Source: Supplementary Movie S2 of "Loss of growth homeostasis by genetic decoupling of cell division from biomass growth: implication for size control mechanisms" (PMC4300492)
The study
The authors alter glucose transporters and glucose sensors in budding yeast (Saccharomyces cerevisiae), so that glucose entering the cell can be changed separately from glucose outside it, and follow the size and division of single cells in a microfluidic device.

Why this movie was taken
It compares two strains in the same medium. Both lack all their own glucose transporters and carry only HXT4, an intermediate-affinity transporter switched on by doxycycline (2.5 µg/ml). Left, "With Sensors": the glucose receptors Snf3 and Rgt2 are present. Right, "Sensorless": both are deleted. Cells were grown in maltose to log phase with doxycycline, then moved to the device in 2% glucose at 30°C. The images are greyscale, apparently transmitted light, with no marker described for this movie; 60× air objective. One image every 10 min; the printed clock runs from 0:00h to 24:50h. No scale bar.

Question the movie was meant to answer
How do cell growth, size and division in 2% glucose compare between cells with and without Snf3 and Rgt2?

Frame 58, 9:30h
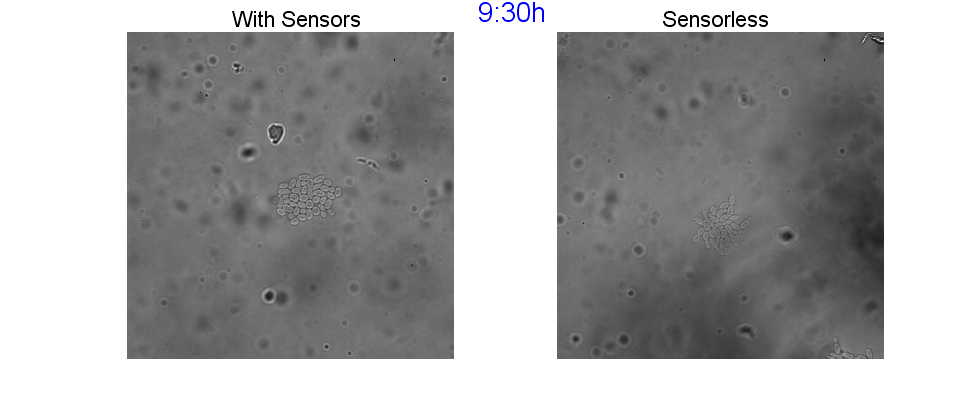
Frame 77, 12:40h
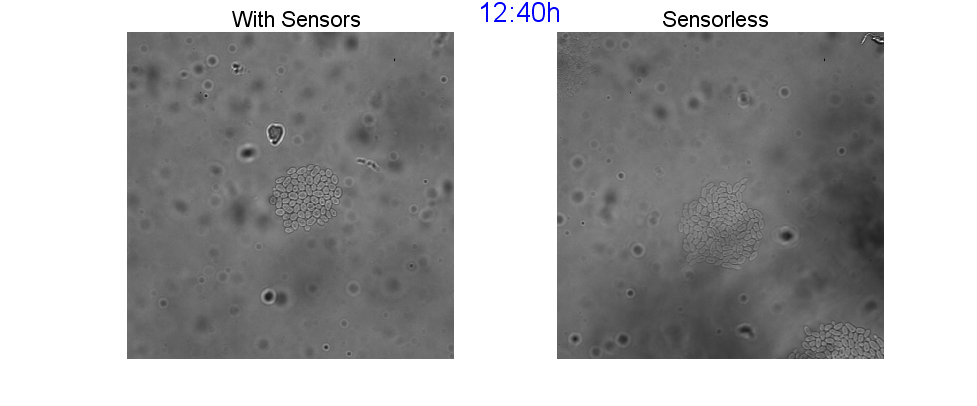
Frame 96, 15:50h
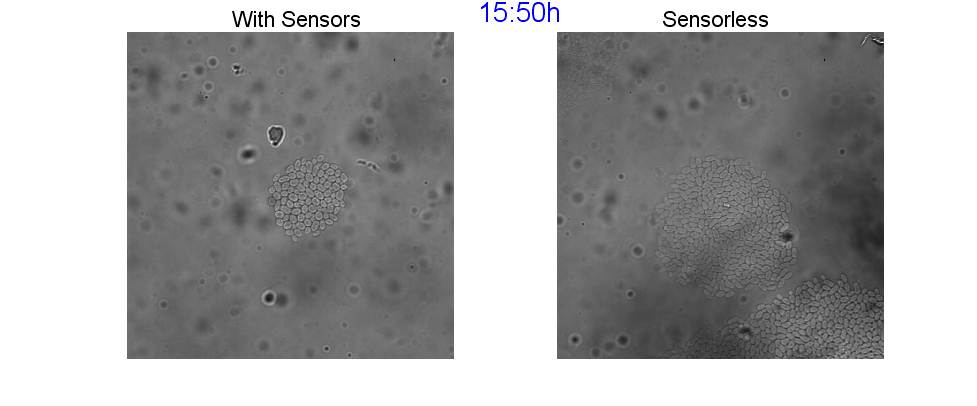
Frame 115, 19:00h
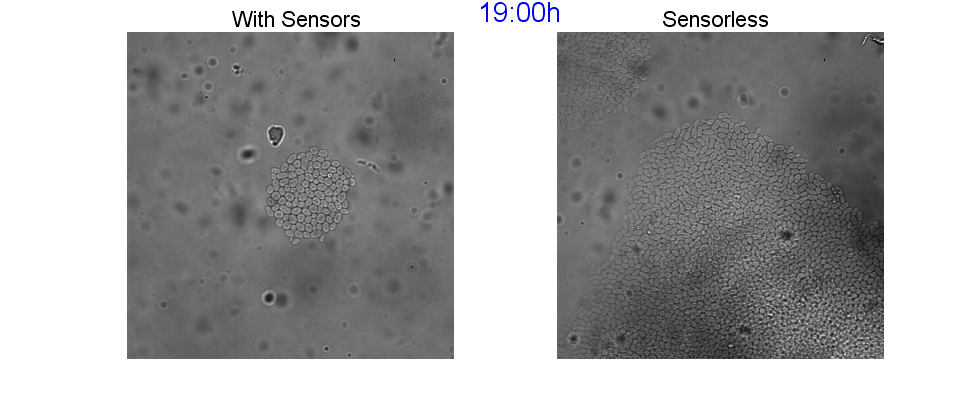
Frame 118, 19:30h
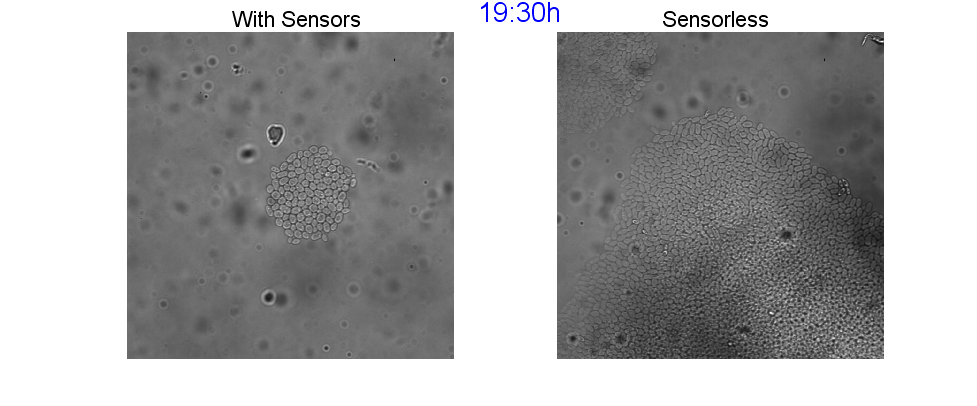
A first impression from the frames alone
The slowdown is close to linear growth in area, as expected if a fixed stock of something limits growth. Seen: body counts run about 45, 70, 90, 110 and 140 (9:30h, 12:40h, 15:50h, 19:00h, 24:50h), and area gained per hour is nearly constant while doubling time stretches from about 3.5 h to 15 h. Known: when a stable growth-limiting component stops being made, it is diluted by division and total growth turns from exponential to linear. Rim-limited growth would instead give a steady radius and accelerating area, and a uniform drop in growth rate would still be exponential. Inference: in 2% glucose with Snf3/Rgt2, the colony may share an almost fixed total capacity, such as stable Hxt4 or another factor whose synthesis has stopped. Notes suggested dilution but did not draw on the linear form. The companion 0.1% movie requires that such a stop depend on high glucose when sensors are present.

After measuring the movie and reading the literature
Slowing yeast colony gains area almost steadily
One filmed yeast colony with a single glucose transporter and both glucose sensors grows normally at first in rich sugar, then for about 15 hours adds nearly the same area every hour while slowing at rim and centre alike; what limits it was not tested.

The cause of this slowdown cannot be tested here: the film has no readout of glucose influx, Hxt4 protein or stores, and the other movie's 2% panel is the same footage. What follows rests on one colony.

The behaviour itself is there. Segmented in every frame, the sensor-bearing colony grows at 0.23-0.26/h for about six hours, then adds roughly 340-450 px of area each hour to the end while its doubling time stretches to 14-17 h. Acceleration does not differ from zero at any of three thresholds and is far below what an exponential would give. A line fitted to frames 58-100 predicts the next 45 frames with an error of 122 px, against 569 for Gompertz, 597 for steady radius and 1659 for an exponential. Against exact linearity, Gompertz fits as well or better within the fitted range, gain falls in the last five hours, and new cells per hour drop from about 9 to 5 while area per cell rises. A brightness change at frame 119 adds a step of about 1.5%.

The slowdown is shared by rim and centre, so it is not limited to the rim. Neither of two control colonies, sensorless or 0.1% glucose, shows it; the sensorless one kept growing fast past the size at which this one slowed.

The proposed cause is weaker. A fixed total predicts that 1/rate rises one hour per hour. This colony gives 0.84-1.24, but rates read by eye from Fig 3B give 0.72, so mean growth in the paper's colonies still gains. A stop in Hxt4 synthesis meets contrary evidence: doxycycline was always present and HXT4 mRNA is steady and alike in 0.1% and 2%, though only early and only as mRNA. Nearly straight count curves also appear in Fig 1 for cells with no transporter.

My best account is the authors': influx too small for the demand set by external glucose. Raised gluconeogenic genes in the sensor-bearing strain fit low influx, but they are raised equally in 0.1% glucose, where cells keep growing, and the other gene sets hardly differ either. The sensorless strain also carries perhaps two to three times more HXT4 mRNA, a strain difference that the comparison does not control.

Fig 3B already plots the slowdown; the near-linear area and uniform slowing were not found in the paper. Linear growth from a fixed component is known elsewhere. Modest interest.

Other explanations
1. Fixed Hxt4 stock because synthesis stopped (about 0.05). FOR: linear area, 1/mu slope near 1. AGAINST: doxycycline present at every stage (Methods); HXT4 mRNA steady near log2 11-12 and alike in 0.1% and 2% (Fig S12); counts sublinear. Limit: S12 probably ends at about 3 h (axis unlabelled) and shows mRNA only.

2. Hxt4 held or removed after translation (about 0.13). FOR: glucose-driven endocytosis of yeast transporters is known (abstracts). AGAINST: no Hxt4 protein data; role of the sensors unexplained.

3. Another fixed factor diluted by growth (about 0.15). FOR: 1/mu slope 0.84-1.24 in this colony. AGAINST: rates read by eye from Fig 3B, log2 units, give 0.72 (SE 0.04), so mean absolute gain in cell number still rises about 40% from 10 to 22 h; counts here bend the other way.

4. Smoothly falling rate with no conserved total (a description that overlaps the best explanation). FOR: Gompertz fits in-sample as well; late gain falls. AGAINST: predicts later frames worse than the line.

5. Sensorless cells simply carry more Hxt4 (about 0.15, not exclusive). FOR: HXT4 mRNA about 1-1.5 log2 units higher without sensors, gluconeogenic genes low there. AGAINST: with sensors, the 0.1% colony grows at the lower HXT4 level. It bears on the left-right contrast, not on the linear form.

6. Rim-limited growth or depletion in the chamber (below 0.03). AGAINST: depth-uniform growth, poor radius fit, continued fast growth of a larger sensorless colony.

7. Imaging or segmentation artefact (below 0.03). AGAINST: three thresholds agree; the step at the brightness change is only about 1.5%.

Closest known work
Nearest opened: PMC4300492 (source). Same strain, footage and slowdown, plotted as falling division rate. Left as new: the near-constant area gain and the depth-uniform slowdown, in one colony.
PMC11666246 (opened, passages): E. coli blocked in DNA replication converge toward linear growth as the genome is diluted; cites Lin and Amir 2018 for the theory. Same: a fixed component bends exponential growth toward linear. Differs: single bacterial cells, limit measured, no glucose sensing.
PMC6624017 (not opened, abstract): glucose gradients shape growth inside yeast monolayers; a spatial limit, not seen here.
PMC3626568 (not opened): growth as nutrient runs out in E. coli batch culture; related shutdown kinetics.
PMC4244573, PMC9398028 (not opened): arrestin-driven transporter endocytosis, basis for rival 2.
Youk and van Oudenaarden 2009: not found in the search; known here only through the source paper.

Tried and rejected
Local-contrast mask without background subtraction merged colony with debris; replaced. S1 right as a repeat: same images. Steady radius, exponential and two-rate exponential: poor fits. Rim-limited growth: flow maps. Natural-log reading of Fig 3B (slope 0.50): dropped once Methods gave log2. Control masks after about 13.5 h: discarded, colonies merge. My earlier statement that area shows no step at the brightness change was wrong: there is a step of about 100 px.

